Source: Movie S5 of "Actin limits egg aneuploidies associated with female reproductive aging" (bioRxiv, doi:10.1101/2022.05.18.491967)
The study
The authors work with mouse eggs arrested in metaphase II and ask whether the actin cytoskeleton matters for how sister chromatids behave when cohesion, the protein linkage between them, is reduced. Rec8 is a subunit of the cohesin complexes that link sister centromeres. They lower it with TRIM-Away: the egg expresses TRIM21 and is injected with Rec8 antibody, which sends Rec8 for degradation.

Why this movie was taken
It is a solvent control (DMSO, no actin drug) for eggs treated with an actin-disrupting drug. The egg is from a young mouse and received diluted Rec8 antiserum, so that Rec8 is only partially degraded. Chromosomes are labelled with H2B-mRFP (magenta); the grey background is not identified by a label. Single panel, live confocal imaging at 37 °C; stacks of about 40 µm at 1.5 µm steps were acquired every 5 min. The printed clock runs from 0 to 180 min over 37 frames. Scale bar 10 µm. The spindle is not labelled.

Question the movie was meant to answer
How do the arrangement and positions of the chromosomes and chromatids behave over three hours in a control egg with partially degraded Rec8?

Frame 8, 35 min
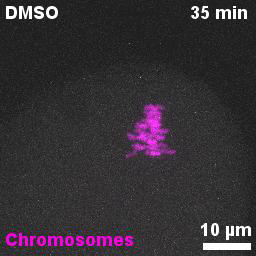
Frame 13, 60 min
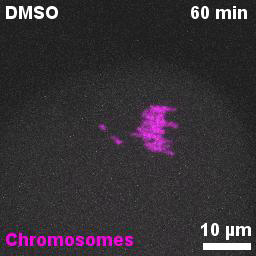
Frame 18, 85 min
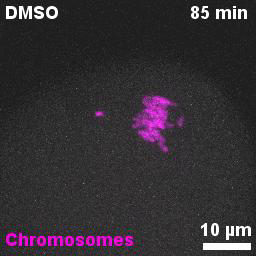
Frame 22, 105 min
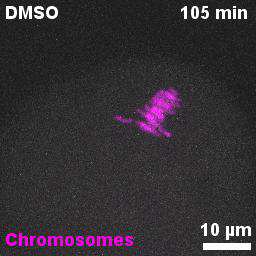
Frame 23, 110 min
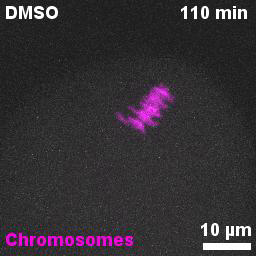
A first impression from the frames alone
Round trip to a presumed pole and back, inside an arrested egg. Seen: the rod detaches by 50 min, sits as a compact spot about 11-12 µm from the array's middle until 90 min, comes back as a rod and merges by about 120 min. Established: separated single chromatids have one kinetochore and are expected to stay at a pole or oscillate unless they gain merotelic attachments or are carried by plus-end motors. Inference: arrested eggs may actively recongress stray chromatids, so a fixed snapshot would undercount cohesion failure. The background does not predict full reversal from pole distance.

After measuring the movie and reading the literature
Stray chromatids leave and return: already reported
In one mouse egg with weakened cohesion, three loose chromatid-sized bodies left the chromosome plate and all three came back, which is the realignment the source paper already shows and counts.

The claims that matter most cannot be tested here: neither spindle nor kinetochores are labelled, so arrival at a pole, single-chromatid identity and the mechanism of return are inferred. Nor does the movie test whether fixed snapshots undercount cohesion failure; the paper counts fixed-egg singles by centromeres rather than position, so that worry may not apply.

Cohesin holds sister chromatids together while an egg waits at metaphase II. When it is partly removed, some separate early. The first reader saw one rod leave the chromosome plate, wait near a presumed pole, and come back.

The movement is real but involves more than one body. A compact spot leaves at 40 min and is about 11 µm away by 50. A separate rod detaches at 50 min, follows, and overlaps the spot by 70-75. One body is back beside the plate at 80 min. The other stays out until 90, then returns as a rod and merges by about 115. Signal suggests the spot returned first and the rod last, but the overlap leaves this open. A third body on the other side rejoins by about 95. So 3 of 3 bodies clearly off the plate in mid-movie returned, in one egg.

Frame repeats and saturation do not explain it, and the plate narrows as the rod merges, arguing against tilt. Against a tidy picture, the plate rewidens later, signal fades, and faint bodies appear near it at the end. The paper's figure scale bar also disagrees about twofold with the movie's.

Returns appear in 4 of 5 other movies opened: S6 and S14 (DMSO), and S7 and S15 (cytochalasin D) before lasting scatter. S3 shows none by 180 min, and S14 still has a body off the plate at its end. Thus return is common but not universal, and in these few movies not confined to eggs with intact actin.

The authors already report this. They define realignment as merging for at least 10 min, score it in 3D, and find about 62% in controls and 31% after cytochalasin D (Fig. 2f). Fig. S4a marks repeated separation and realignment. Fig. 2c shows this very egg with bodies away at 50, 75 and 100 min and back at 125. The published version says chromatids are 'transported back to the spindle equator'.

The reader's inference that eggs can recongress strays is supported as behaviour. Its cause is open; error-correction cycles in fly chromatids are an analogue. What is left is a small detail, two successive visits to one place, too thin for a new claim.

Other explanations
Probabilities are judgements.
(1) Identity swap, so the last body home is A: about 20%. Signal favours B but bodies overlap at 65-75 min. Two excursions happened either way.
(2) Bodies are sister pairs, making return ordinary congression: about 10%. Size and dimness suggest singles; no centromere marker.
(3) Tilt or projection shortens distance: about 5%. Plate narrows during the merge, though it rewidens at 130-135.
(4) One body left the depth and another was counted as returning: about 5% here (signal present 40-105 min); higher for the one-frame return in S14.
(5) Noise or bleaching: under 1%; peaks 56-146.

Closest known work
Nearest: PMC9858517 (opened), the published version. Same: chromatids 'transported back to the spindle equator', 62% vs 31%, and without F-actin 'cycling between opposite sides'. Left as new: only the detail that two bodies visited the same place in turn in this egg.
PMC6168270 (opened): fly embryos, partial cohesin loss; oscillations likened to isolated chromatids in error-correction cycles. Different cell type.
PMC3149067 (opened): human cells in long arrest; single chromatids escape; return not described in passages read.
PMC12618256 (opened): acute REC8 loss in eggs, scattering measured; return not described in passages read.

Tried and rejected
Repeated frames, saturation, noise: rejected. Tilt as main cause: unlikely, not excluded. One rod track over 50-90 min: rejected. Return only with intact actin: rejected; both CytoD eggs opened show early returns. Intensity linking: favours, does not prove, identity.

